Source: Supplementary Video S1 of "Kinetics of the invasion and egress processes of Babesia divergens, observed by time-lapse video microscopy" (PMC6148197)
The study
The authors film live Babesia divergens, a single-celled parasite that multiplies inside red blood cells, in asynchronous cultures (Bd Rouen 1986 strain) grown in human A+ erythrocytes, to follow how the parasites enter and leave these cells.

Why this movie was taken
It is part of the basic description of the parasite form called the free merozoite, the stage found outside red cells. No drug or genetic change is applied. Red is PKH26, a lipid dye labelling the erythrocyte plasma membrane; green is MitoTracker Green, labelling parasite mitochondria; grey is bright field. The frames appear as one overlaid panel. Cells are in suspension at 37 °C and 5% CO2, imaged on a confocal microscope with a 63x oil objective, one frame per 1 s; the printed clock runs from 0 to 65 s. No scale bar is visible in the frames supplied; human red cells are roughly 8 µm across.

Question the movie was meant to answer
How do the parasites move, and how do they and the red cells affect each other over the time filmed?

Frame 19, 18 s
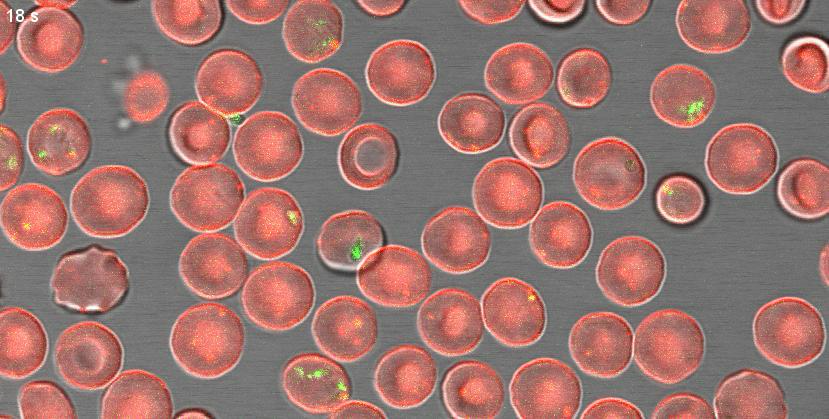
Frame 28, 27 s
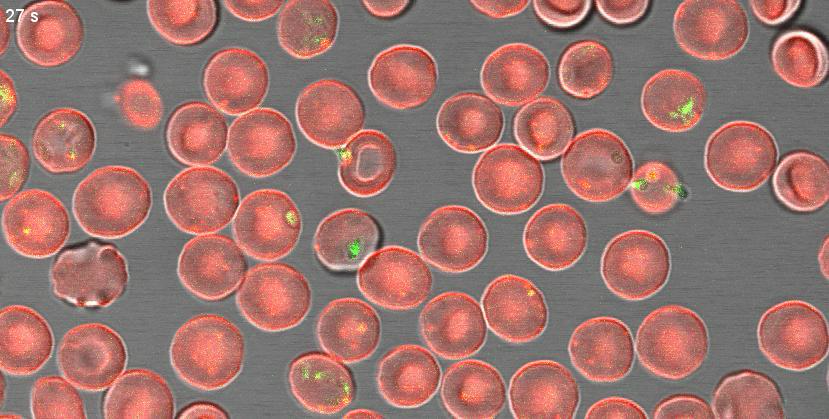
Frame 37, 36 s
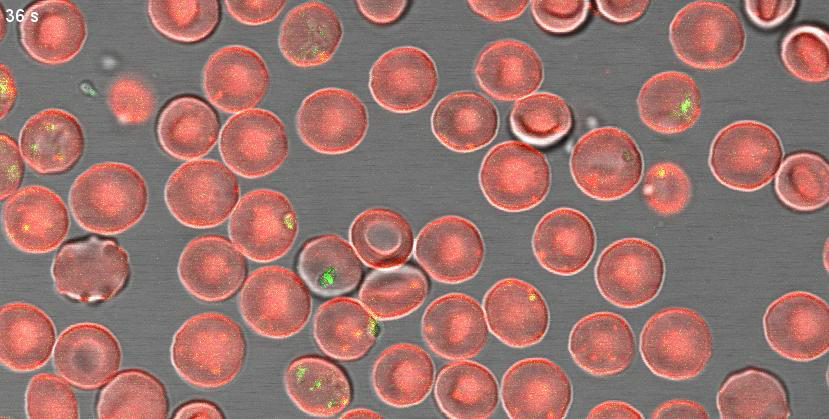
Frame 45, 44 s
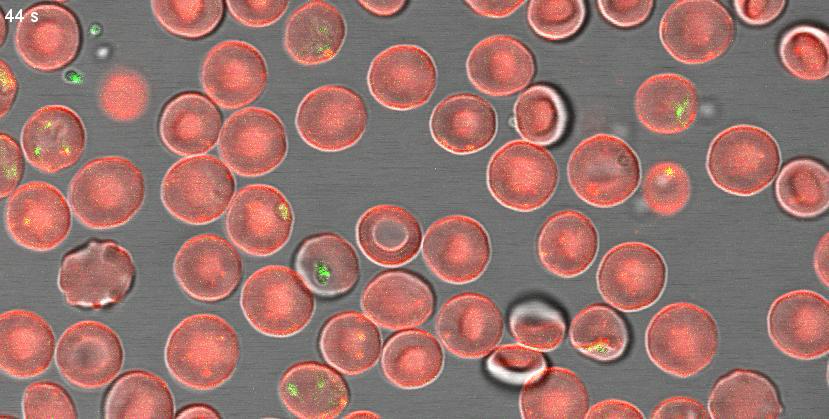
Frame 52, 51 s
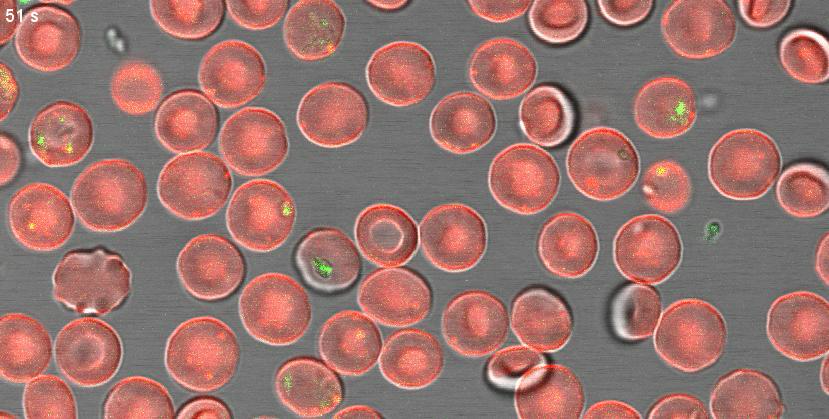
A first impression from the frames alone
Red cells are carried forward with the merozoite, suggesting it also grips a third surface such as the glass. Seen: in at least three encounters the contacted cells move in roughly the parasite's own direction. The pair shifts by about half a cell diameter at 16-18 s, the cup-shaped cell by nearly a diameter at 27-31 s, and the creased cell and its neighbour by a few micrometres at 44-48 s. More distant cells hardly move. Established: at this scale inertia is negligible, so if the parasite pulled itself along a free red cell and nothing else, that cell should be driven backward. Inference: forward displacement means the parasite pushes off something else, probably the glass, while it shoves or tows cells. This bears on the question the notes left open, whether it glides on glass. The first empty host also shifts forward at 16-18 s, so towing through adhesion or local fluid entrainment is an alternative.

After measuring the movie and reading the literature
Crawling Babesia parasites shove red cells forward
In 9 of 12 measured contacts by one travelling Babesia parasite, the touched red cell was carried in the parasite's own direction rather than pushed back, which suggests that the parasite grips something else, perhaps the glass, on which a related species is already known to glide.

A merozoite of Babesia divergens leaves its ruptured host and threads through a layer of settled red cells. The first reader noticed that the cells it touches travel with it. For this one parasite that holds: in 9 of 12 measured contacts the cell ended further along the parasite's course than distant cells ever drift, in 2 it did not move clearly, and in 1 (c34) it moved backward. The mean is +2.0 um. The pair beside the old host moves 4.3-4.8 um and the cup-shaped cell 7.7 um; cells more than 17 um away give -0.06 +/- 0.36 um. The stage is steady. The creased cell, outside the twelve, first recoils while folding and then ends about 4 um forward, shoving an untouched neighbour about 3 um.

Whether the parasite holds the glass is untested: no movie images that contact, and there are no beads, inhibitor or z-series. Forward carrying alone does not settle it, since a neighbouring red cell stuck to the glass could be the anchor. Two further observations favour an outside grip. Merozoites travel away from red cells: a second one covers 16.3 um almost straight in seven seconds, and the main one crosses open ground for about one step. In Video S9, one merozoite tethered to its empty host moves together with it in the same direction before another cell is touched. Internal forces alone cannot do that (established mechanics, applied here by inference). Cells at 48-80 px also edge forward, so fluid entrainment probably adds a little. In S2, an invaded cell moved toward its parasite instead, and S10 showed no carrying by eye.

The source paper says that merozoites 'dragged, flipped and rotated' erythrocytes and displace them by force. I found no directions and no mention of gliding on glass. The nearest known work I opened showed actin-dependent gliding of B. bovis on glass in 2012, and a later B. divergens study treats gliding as established. What is left as new is modest: signed displacements, with a control, for one B. divergens merozoite.

One lead remains. In both lasting attachments examined, the red cell moved toward the parasite, but a passing contact did so too, and the cells were folding. Tracking the eleven invasions the authors filmed could test it.

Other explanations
Fluid entrainment or a local current: for, cells at 48-80 px and the old host also edge forward. Against, the effect falls to +0.6 px at 80-120 px and about 0 beyond. About 10% as the main cause; some contribution is likely.

Grip on a neighbouring red cell that is stuck to the glass: for, the parasite is often between two cells and c92 barely moves. Against, the open-ground travel and S9 towing have no such cell in contact. About 15% as the main cause in S1; it may contribute to single contacts and is not excluded for any one of them.

Movement above the glass without surface contact: against, no swimming organelle is known (established). Out-of-focus merozoites occur in S10, and there is no z-series, so not excluded. About 5%.

Pushing versus towing: both occur and both need outside traction; not true alternatives.

Drift, splice or tracking error: unlikely from registration, distant-cell control and raw panels, though hand-read parasite positions and tilted-cell centres limit precision.

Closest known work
Nearest: PMC3323635 (opened). Babesia bovis merozoites glide on glass slides at up to 1.2 um/s, leave trails on poly-lysine glass, and stop with 1 uM cytochalasin D or jasplakinolide. Same: substrate gliding by a Babesia merozoite. Left as new here: another species, and signed displacements of touched red cells with a distant-cell control.

PMC12872469 (opened): B. divergens; gliding motility drives egress, and ASP3-knockdown merozoites keep 'gliding motility over the RBC surface and often contacted multiple cells'. Passages read give no red-cell displacement direction or glass traction.

PMC13212327 (review, opened): substrate-dependent, actin-dependent gliding of Plasmodium merozoites (Yahata 2021, original not opened).

PMC7644091 (not opened; abstract opening only): actomyosin force in P. falciparum invasion.

PMC6148197 (source, opened): dragging and displacing described, not analysed by direction.

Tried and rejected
First automatic segmentation and linking lost fast cells and split touching ones; replaced by rim-ellipse fits with hand re-seeding (a check returned nothing). Automatic green detection of the parasite was too noisy, so positions were hand-read. Step-wise statistics (N=74) were set aside as pseudo-replicated. In S9 one neighbour merges with the old host from frame 38, so only frames 33-37 are used. S2 areas are unstable during folding. My earlier statement that S9 neighbours moved 4 px or less was wrong for one edge-clipped segment (6 px) and is corrected.

